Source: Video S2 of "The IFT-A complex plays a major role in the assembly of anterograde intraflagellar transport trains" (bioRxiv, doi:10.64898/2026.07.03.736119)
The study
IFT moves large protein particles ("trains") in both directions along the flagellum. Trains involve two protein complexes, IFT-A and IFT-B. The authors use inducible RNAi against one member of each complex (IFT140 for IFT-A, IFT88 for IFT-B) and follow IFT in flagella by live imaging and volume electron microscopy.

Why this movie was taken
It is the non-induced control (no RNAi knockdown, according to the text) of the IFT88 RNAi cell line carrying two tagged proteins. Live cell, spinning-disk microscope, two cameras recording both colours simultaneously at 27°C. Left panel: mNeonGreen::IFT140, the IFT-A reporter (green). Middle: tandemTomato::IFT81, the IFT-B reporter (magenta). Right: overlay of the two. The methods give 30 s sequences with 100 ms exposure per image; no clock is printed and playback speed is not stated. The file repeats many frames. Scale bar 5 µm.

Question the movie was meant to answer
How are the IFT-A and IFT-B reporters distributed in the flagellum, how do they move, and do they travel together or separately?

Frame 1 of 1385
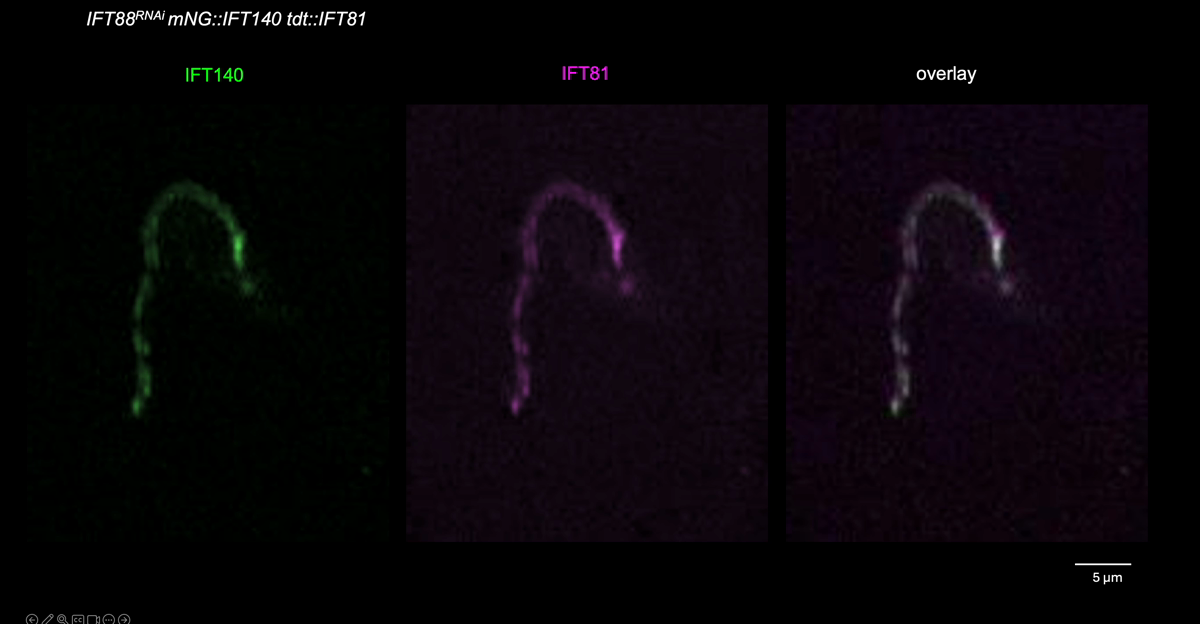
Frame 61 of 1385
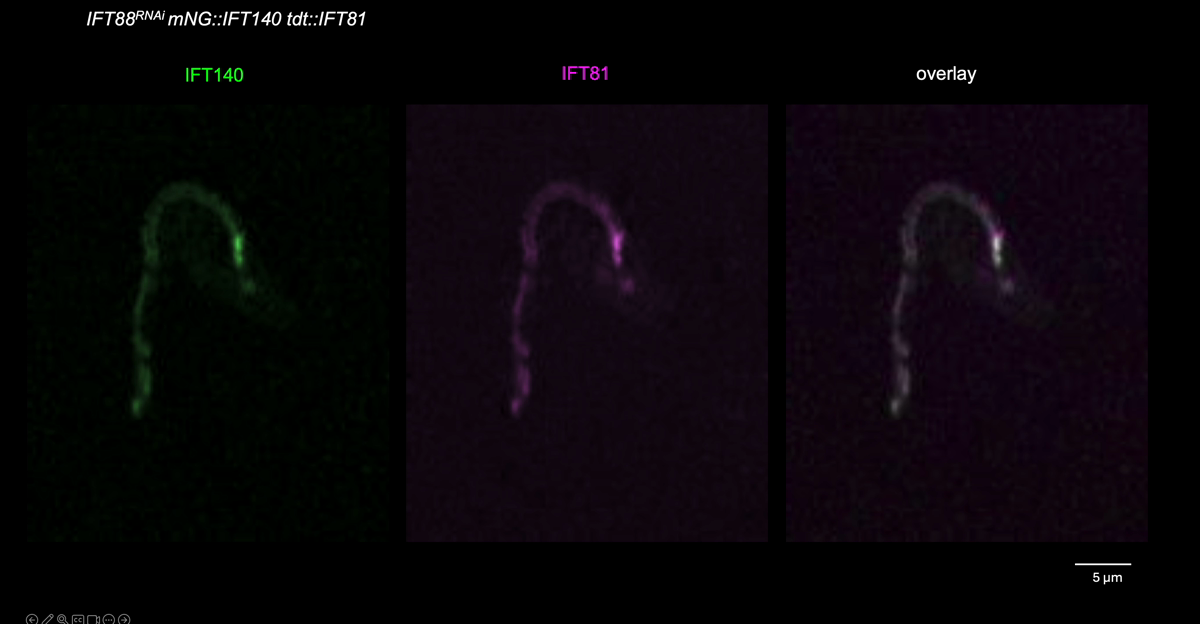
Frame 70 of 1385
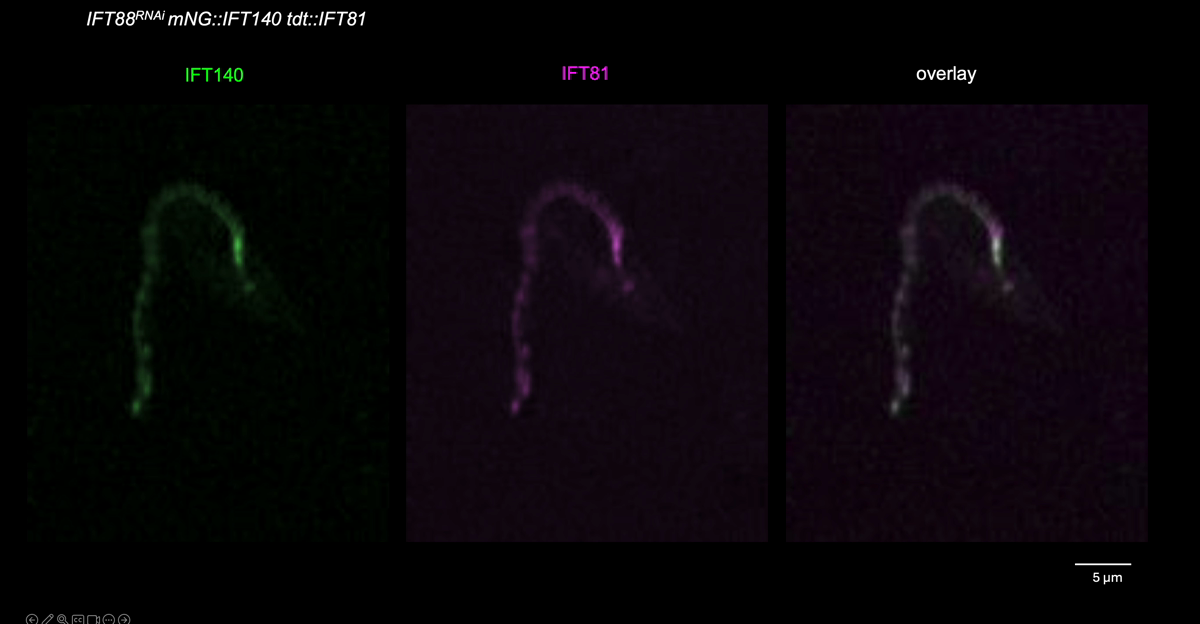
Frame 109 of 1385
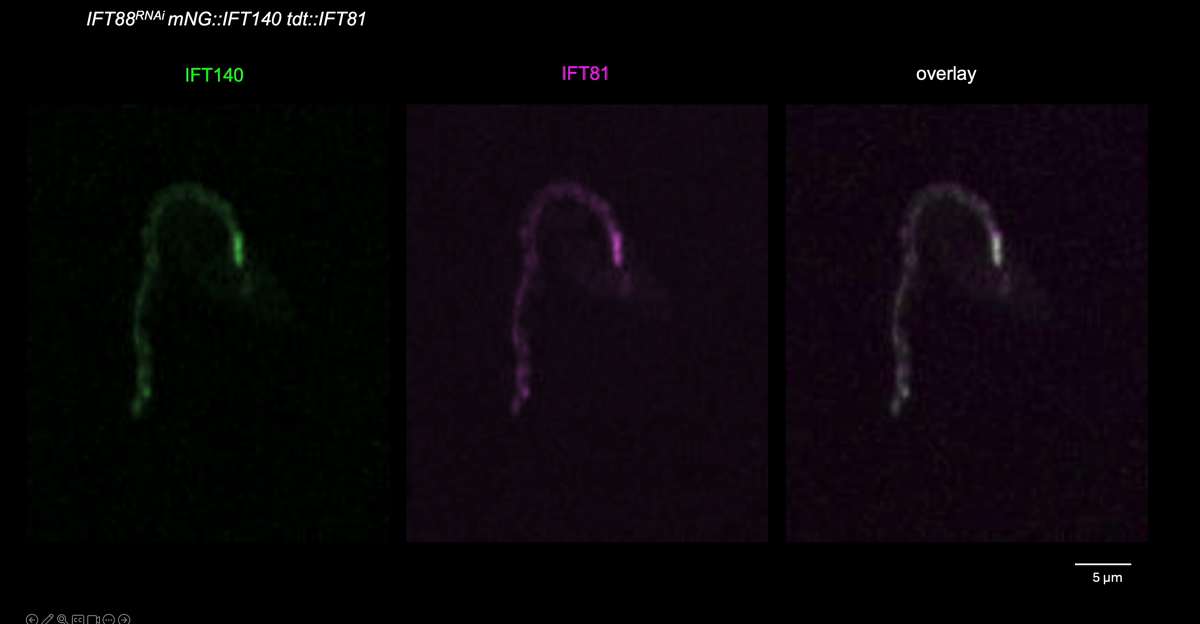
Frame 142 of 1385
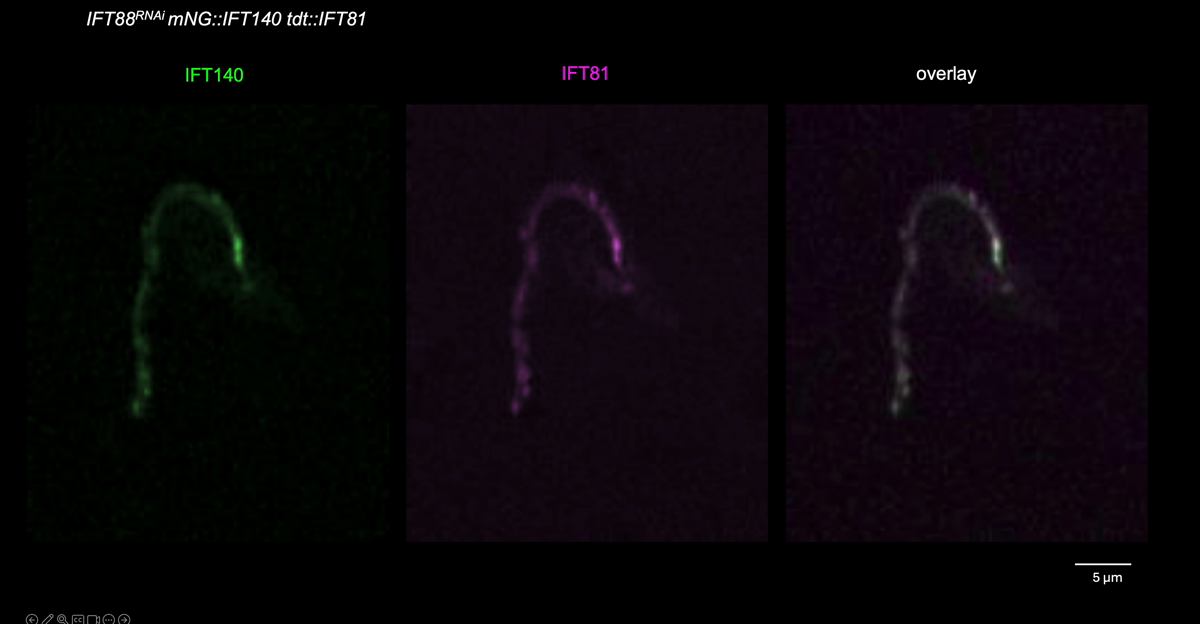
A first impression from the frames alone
The largest IFT store is a persistent bar inside the proximal flagellum, not the base spot. Seen: the brightest IFT140 and IFT81 signal is a band about 3 µm long, separated from the base spot by a dim gap, and it stays in place throughout. Known: IFT proteins are expected to pool at the base, and a trypanosome flagellum crosses the flagellar pocket before emerging along the cell body. Inference: trains may queue or stall where the flagellum leaves the pocket and its extra structures begin. Other readings are a long arrested train, a short second flagellum lying over the first, or a stretch that happens to lie flat in focus. A focus effect alone does not easily explain the sharp proximal edge and the dim gap.

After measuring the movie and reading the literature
Bright transport-protein patch beyond one flagellum's base
In one of five filmed control trypanosomes, the brightest patch of flagellar transport proteins sits still a short way beyond the flagellum's base and fades during the film; the other four are brighter at the base, and why this cell differs was not tested.

The claim kept is narrow: in 1 of 5 live control cells, the brightest IFT signal is a stationary patch beyond the base. Tests of its cause (bleach recovery, z-stack, pocket, rod and basal body markers, DNA count, more cells) cannot be run on these movies, and the count goes against a general rule.

Intraflagellar transport proteins normally pool at the trypanosome flagellum's base, as the source paper says. Here I traced the flagellum in both colour panels. A base spot is followed by a dim gap near 1 µm and a bar with half-maximum edges at about 1.9 and 4.0 µm, peaking at 3.4 µm in both reporters. The bar exceeds the base in all 433 sampled frames, is unsaturated, hardly moves, and is 3-4 times brighter than the shaft. It is nearer 2 µm than 3 µm long, and the printed scale may overstate distances.

Its proximal half keeps 51% of its IFT140 and 31% of its IFT81 signal, the base 97% and 60%. That fits material bleaching in place or draining, but in IFT81 the bar's distal half (37%) fades little more than the distal shaft (43%). Of five hand-picked tracks leaving the base, one is significant in both colours and appears to cross the bar. It moves faster within the bar than before it and pauses near 7 µm, outside. No significant track stops in the bar. Slow velocity peaks occur at 9-12 µm as well. So queueing or stalling at the pocket exit is not shown; an accumulation of slow or arrested material is only my preferred inference, about 45%.

In Video S3 and the three Video S1 cells the base is brighter than the next few µm; only the IFT139 cell has a weaker second maximum at 2-3.5 µm. Focus is a real rival: the IFT122 cell also shows a dim gap and then a bright stretch. A short second flagellum is not excluded, though the one nearby extra spot carries almost no IFT140.

Figure 4A shows the same cell with the bar visible, without comment in the passages found. Arrested IFT81 trains in normal trypanosomes are already reported by this group (PMC11321045); Giardia pools IFT at flagellar pores (PMC6992383). A cited 2025 paper on the proximal trypanosome flagellum could not be opened and may explain this. What remains new is one cell's bright, two-reporter patch, of modest interest until counted with markers.

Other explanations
1) Focus/geometry (about 25%): base and gap deeper, bar in focus. For: single plane; S1 IFT122 also shows a dim gap and then a bright maximum at about 9 µm, so the first reader's dismissal of focus is too strong. Against: bar is 3-4 times brighter than the shaft beyond it, with a distal edge near 4 µm; bar halves fade differently in IFT140. Untested without z-stack. 2) Short new flagellum lying over the old one (about 18%). For: would add signal locally, its base could merge with the base spot. Against: simple doubling does not give 3-4x; only one base spot is resolved; the second spot about 1.8 µm away is nearly IFT81-only (about 8 against about 0 units). Untested without DNA or basal body markers. 3) One long arrested train: FIB-SEM control trains approach 3 µm, so length fits; included in the 45%. 4) Display, saturation, held frames or misregistration (about 2%): a check. 5) Other, such as an unhealthy or immobilised cell (about 10%).

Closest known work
Nearest opened: PMC11321045, same group, T. brucei tdT::IFT81: concentrated at the base, 'a few arrested trains (vertical traces)' in kymographs. Same: stationary IFT material in normal flagella. Left as new: only that in one cell a stationary patch beyond the base outshines the base in both IFT-A and IFT-B. PMC6992383 (opened): Giardia IFT accumulates at flagellar pores instead of basal bodies; similar idea, different anatomy. PMC4015504 (opened): review; trypanosome base pool with mix-and-queue model. PMC4518662 (opened): pool assigned to the transition zone. PMC5451262 (abstract only): Chlamydomonas trains queue at the base. PMC11148470 (opened): only a reference-list hit. Araujo Alves et al. 2025 J Cell Biol, by title the most relevant, was not found in PMC and was not read; it may already describe this.

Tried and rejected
Saturation, held frames and panel offset as causes. Transient snapshot: bar persists through the film. Complete blockage: one significant track appears to cross. Slowing inside the bar: not shown; the significant track is faster there and the velocity scan finds equally slow peaks at 9-12 µm. Velocity scan also gives high retrograde Z (for example 7.4 in the bar, IFT140), because its block-shuffle null removes all spatial correlation, so its Z values are not evidence of direction. Tracks E2-E5 not significant; anchors were picked by eye. S1 distances of a check used a wrong scale and were redone in a check. A check failed for memory.

